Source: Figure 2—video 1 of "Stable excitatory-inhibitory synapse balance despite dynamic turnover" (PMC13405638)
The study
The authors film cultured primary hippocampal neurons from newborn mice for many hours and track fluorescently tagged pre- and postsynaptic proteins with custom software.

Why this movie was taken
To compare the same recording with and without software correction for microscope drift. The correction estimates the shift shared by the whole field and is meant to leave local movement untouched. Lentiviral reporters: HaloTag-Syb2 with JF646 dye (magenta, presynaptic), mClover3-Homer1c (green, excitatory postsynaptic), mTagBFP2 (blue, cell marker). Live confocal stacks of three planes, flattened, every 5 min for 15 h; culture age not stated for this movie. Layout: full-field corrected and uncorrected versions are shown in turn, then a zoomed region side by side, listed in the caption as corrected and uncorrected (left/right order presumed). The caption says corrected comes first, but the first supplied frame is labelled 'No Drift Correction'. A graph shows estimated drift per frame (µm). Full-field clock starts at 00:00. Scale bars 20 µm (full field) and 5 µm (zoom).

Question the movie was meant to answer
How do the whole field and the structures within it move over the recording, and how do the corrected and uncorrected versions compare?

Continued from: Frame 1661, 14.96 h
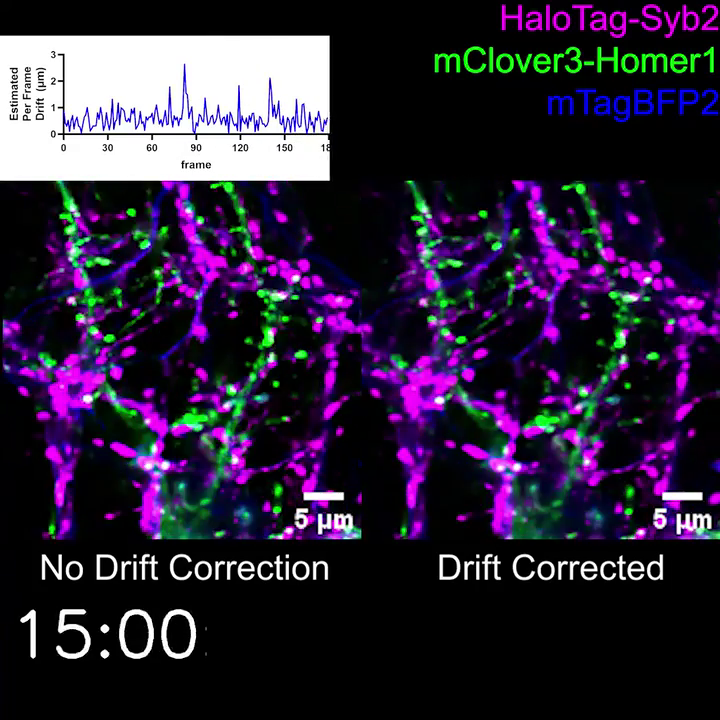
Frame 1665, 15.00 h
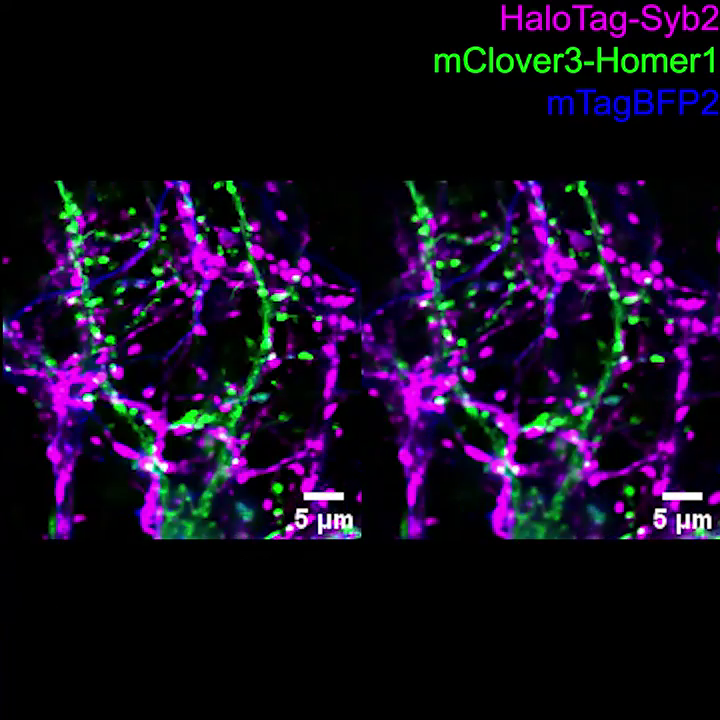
The right-hand dendrite was probably intact all along. Its beaded shaft becomes a smooth, Homer1c-filled cable in a single 5 min step, and the soma's texture fills in too, too fast for a shaft to rebuild. A similar smooth look had come and gone just before, so a focus change is the best explanation. The clock is gone, but this image matches the full field at 15:00: the close-up's clock runs one 5 min step ahead, so nothing here lies beyond the 15 h recording.

In this plane a faint thread seems to join the shaft to the Homer1c spot about 5 µm away, which supports a slender protrusion and not a detached fragment. Small spiky projections also stand out along the inner side of the shaft, perhaps filopodia, though they need not be new. The lobed Homer1c patch near the soma persists.

The main axons and dendrites hold their positions. Both views still agree, so lateral correction preserves the remodelling but cannot remove focus changes.

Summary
The cultured hippocampal neurons kept their synaptic material while continually rearranging the neurites that carry it. Syb2 puncta, marking vesicle clusters, and Homer1c puncta, marking postsynaptic scaffold, were widespread at 0:00 and 15:00, but single synapses could not be followed. Beneath them, the network deformed: the axon bundle's bend moved roughly 8 µm, mostly before 11:20, while the central soma shifted 1–3 µm the other way, and the tips of the upper dendrites drew together. Local tension and adhesion probably drove this.

Protrusions searched on top of that. A dendritic side branch lost its reach by 1:00; another grew from a knob at 5:40 to a 15 µm fork by 11:20, then shortened. Several mTagBFP2-bearing tips behaved like growth cones. One came nearly 40 µm to the central neuron's upper dendrites between about 4:20 and 6:30 and left an axon there; another advanced about 24 µm between 11:40 and 12:40; one at lower right reached into open ground and withdrew. Close up, Homer1c-filled processes reached toward neighbouring axons and mostly flickered, vanished or broke into puncta. Dendrite shafts that switched between beaded and smooth within 5 minutes show that focus altered some apparent structure.

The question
The movie answers it for local movement. Bundle sag, branch growth and growth-cone advance recur in both full-field versions, and no shared shift can move the bend one way while the soma moves slightly the other way. Correction does remove shared jitter: typical frame-to-frame movement of the whole field falls from about 0.08 µm to about 0.02 µm, and the largest jump, about 0.6 µm near 6:50, disappears. The accumulated difference is small, at most about 0.9 µm, so in the zoom, labelled uncorrected on the left, the two views always look nearly alike.

The graph's values, with a 2.6 µm peak near 6:50, follow these jumps in time but are several times larger than the movement visible against the scale bars, so its scale is uncertain. No independent fixed reference is shown, and focus changes remain uncorrected.

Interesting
1. A Homer1c-filled swelling travelled up a dendrite between 4:35 and 5:30, pausing and then running about 8 µm in 15 minutes, and a side process fanned out where it stopped. It could be a slow, actin-wave-like structure that seeds branches. Confidence is moderate for the travel, low for the mechanism, since nothing reports actin. Image an F-actin probe with a volume marker in full stacks, then perturb Arp2/3.

2. The axon bundle and dendrites moved several micrometres while the soma stayed nearly in place. This suggests unequal tension or adhesion. I am confident of the relative movement, but not its cause. Laser-cut the bundle and measure recoil, or inhibit myosin II.

3. Most Homer1c-filled processes that dendrites sent toward Syb2-bearing axons were lost, whereas the axon laid down by the arriving growth cone stayed for hours. Homer1c may simply fill the protrusions, with only rare contacts stabilised. Confidence is moderate for the turnover, low for contact selection. Add a membrane marker and a presynaptic active-zone marker, and compare process lifetimes with and without contact, or with activity blocked.

